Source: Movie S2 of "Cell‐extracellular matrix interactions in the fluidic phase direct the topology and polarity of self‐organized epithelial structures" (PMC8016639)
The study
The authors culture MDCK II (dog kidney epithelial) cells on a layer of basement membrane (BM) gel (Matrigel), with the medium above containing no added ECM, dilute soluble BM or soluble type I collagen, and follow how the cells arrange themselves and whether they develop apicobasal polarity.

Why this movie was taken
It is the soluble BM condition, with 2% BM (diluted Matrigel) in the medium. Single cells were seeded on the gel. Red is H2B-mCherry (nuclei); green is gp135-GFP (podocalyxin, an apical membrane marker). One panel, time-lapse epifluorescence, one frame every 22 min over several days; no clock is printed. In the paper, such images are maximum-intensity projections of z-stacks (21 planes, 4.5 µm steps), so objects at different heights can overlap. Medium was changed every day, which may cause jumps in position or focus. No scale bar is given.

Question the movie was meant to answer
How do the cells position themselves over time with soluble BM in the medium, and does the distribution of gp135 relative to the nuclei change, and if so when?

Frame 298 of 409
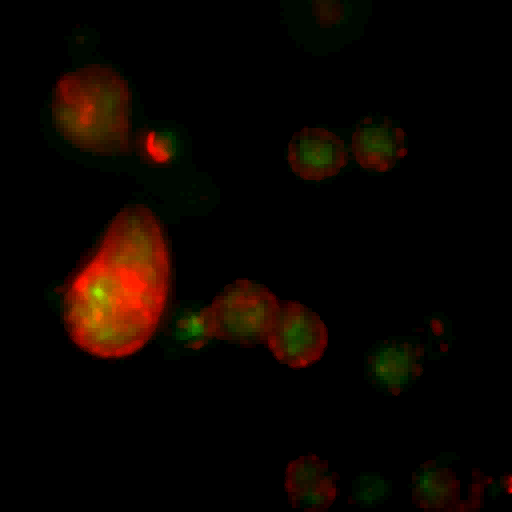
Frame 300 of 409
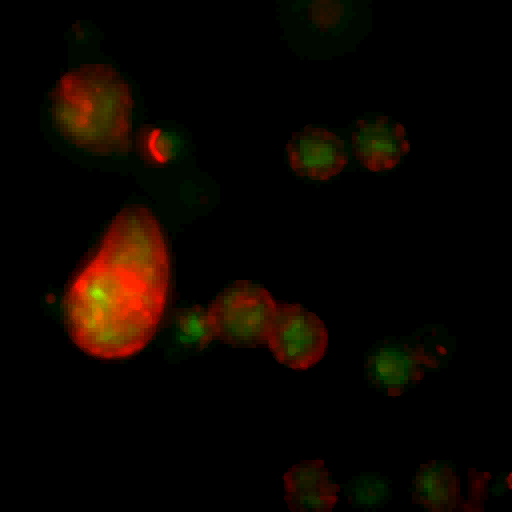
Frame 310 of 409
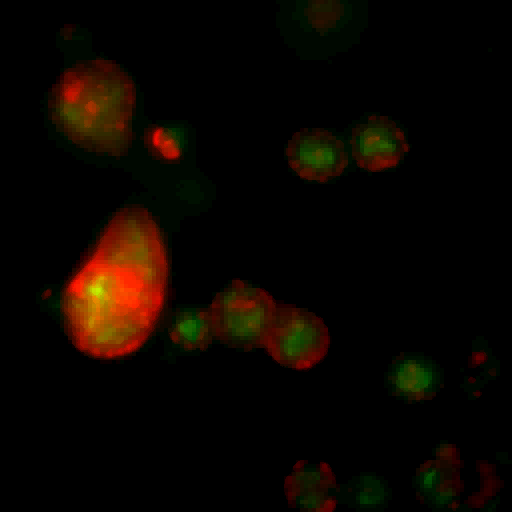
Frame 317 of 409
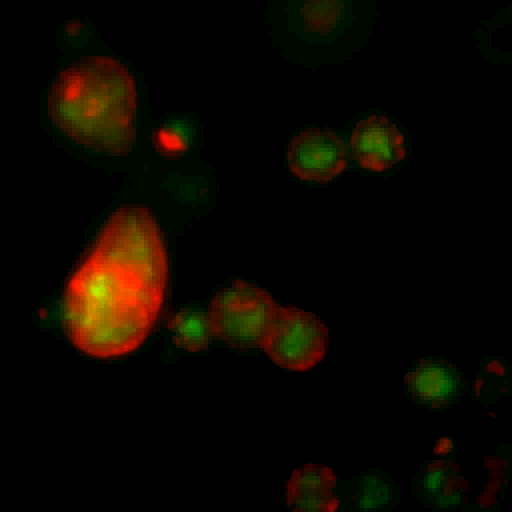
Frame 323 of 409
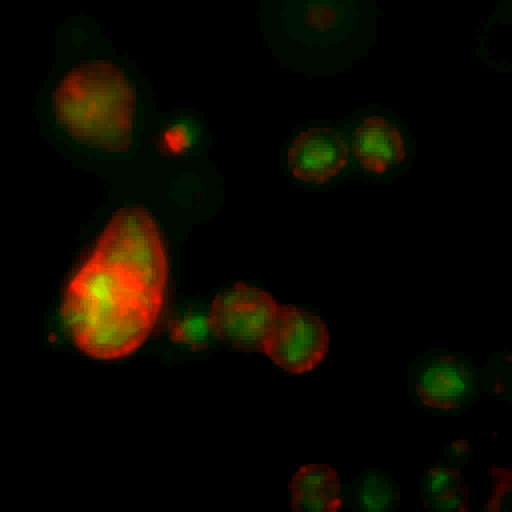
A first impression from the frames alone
A stationary, probably inward-polarised cluster starts travelling just after touching a small group, then stops. Seen: the cluster holds almost the same position from about frame 280 to 304. The few-cell group's nuclei bridge to it around frames 298-304 and then separate. From about 304 to 339 the cluster moves roughly two of its own diameters in the direction the small group left, while the fused mass, touching clusters and right-hand pair barely move, so field drift does not explain it. Over frames 350-409 it is nearly still again. While it moves, gp135 reaches the leading side and visible nuclei lie mostly on the trailing and lower sides. Established: cysts with basal surfaces outward are usually thought of as sessile, although groups of MDCK cells can crawl or rotate on matrix. Inference: brief contact or a matrix track may have set off whole-cluster migration, or the small group may have pulled the gel. This is one event, so the timing could be coincidence.

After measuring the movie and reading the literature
A hollow cell ball follows a departing neighbour
One small ball of kidney cells with the apical marker at its centre, still for about 8 hours, moved about three of its own widths in 17 hours behind a small roaming group that had just overlapped it, then stopped; this happened once, and four earlier close approaches by that group were followed by no such move.

One lobule, one run. The movement reported by the first reader is real; the claim that contact started it is weak.

Against the claim: the few-cell group came close to the lobule in five separate episodes up to the start of the run, and only the last was followed by a run. After the other four the lobule moved 6-8 px in 15 frames. An earlier 21 px move towards the group began before the halos met. A dim group, probably the same one, later sits beside the lobule at 349-370 with no run. A second cyst touched by a passing pair of nuclei moved only 5-10 px, no faster near than far.

What is seen: against fixed neighbours the lobule moves 3.6 px between frames 280 and 302, 132 px by 349, and 1.5 px from 355 to 409. That is about three diameters in 17 hours. It is the only runner among six clusters tracked over 234-334; the other five shift at most 8-15 px in 30 frames, against 87. Stage jumps occur only at 234 and 349. The small group overlaps the lobule at 299-304 and parts at 305, and it leads: it is well to the right by frame 310, when the lobule has barely started. All five non-overlapping steps at 303-328 point towards it, as do two of two at 263-273 and four of five at 234-259; but only three of five do at 276-301 and seven of 13 at 167-232, which is chance. My first count, 25 of 25, used overlapping intervals and a one-sided search, and I have dropped it.

The proposed front-rear arrangement is not consistent: nuclei trail weakly, then lie ahead, and keep that side after the stop. Rising brightness and size leave room for rolling, refocusing or lumen growth.

Cause is untested. Coupling through adhesion or shared matrix is my best guess (about 45%), barely ahead of an independent run or a cue followed by both (about 40%). Fig 3 shows laminin shared by neighbouring lobules, which allows a matrix link but does not show one here.

None of the source figures plots movement of polarised lobules, and neither other time-lapse opened has separate polarised cysts. Organoids, some with lumens, are known to migrate in Matrigel at 10-20 um/h. What is left is one MDCK cyst that went after a neighbour without fusing. Beads, confocal sections and many encounters are needed.

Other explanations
1) Independent run, or M and S both following the same track or cue, such as towards the large lower-right mass (about 40%). For: 4 of 5 approaches without a run; similar speeds in early and other-movie clusters; run ends near that mass. Against: 5 of 5 steps towards S, S leading; but a shared cue predicts this too. 2) Local gel transport (about 8%). For: no beads. Against: botR and botM close by do not follow. 3) Loss of grip, rolling or floating (about 7%). For: brightness and size rise, nuclear crescent changes side. Against: directed, goes the way S went. 4) Stage drift or medium change (<1%): jumps only at 234 and 349; fixed neighbours exclude it. 5) Projection overlap without touching: possible for the contact, not for the run.

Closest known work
Nearest, PMC6514079 (opened, passages): about one in ten chicken intestinal organoids moves through Matrigel at 10-20 um/h, collisions end in fusion, and some with an empty lumen still move and fuse. Same: lumen-bearing epithelial bodies crawling at a similar inferred speed. Left as new: one MDCK cyst on gel going after a group that had overlapped it, without fusing. PMC7903752 (opened, passages): a pancreas organoid cluster migrates about 250 um at 10 um/h (max 23) before forming a sphere; no following. PMC9424768 (opened, passages): smooth muscle cells attract at a distance on Matrigel plus collagen, from a co-author's laboratory; single mesenchymal cells; it cites Guo 2012 and Shi 2014 on mammary clusters (not opened). PMC8016639 (source, opened): mutual attraction with collagen. PMC12714399, PMC10760762 (not opened): leader cells and matrix deformation.

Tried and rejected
Contact as sufficient trigger (1 of 5 episodes followed by a run). The 25-of-25 direction count and its time-shift null: intervals overlapped and S was sought mostly to the right, so replaced by non-overlapping steps and an all-round search. Nuclei-behind/gp135-ahead axis (not consistent). Repeat in botL (no contact dependence). Stage drift. Speed unusual in general (no; unusual only among late cysts here). The automatic linker caught only part of the run (2.48 px/frame), so manually seeded tracks were used.

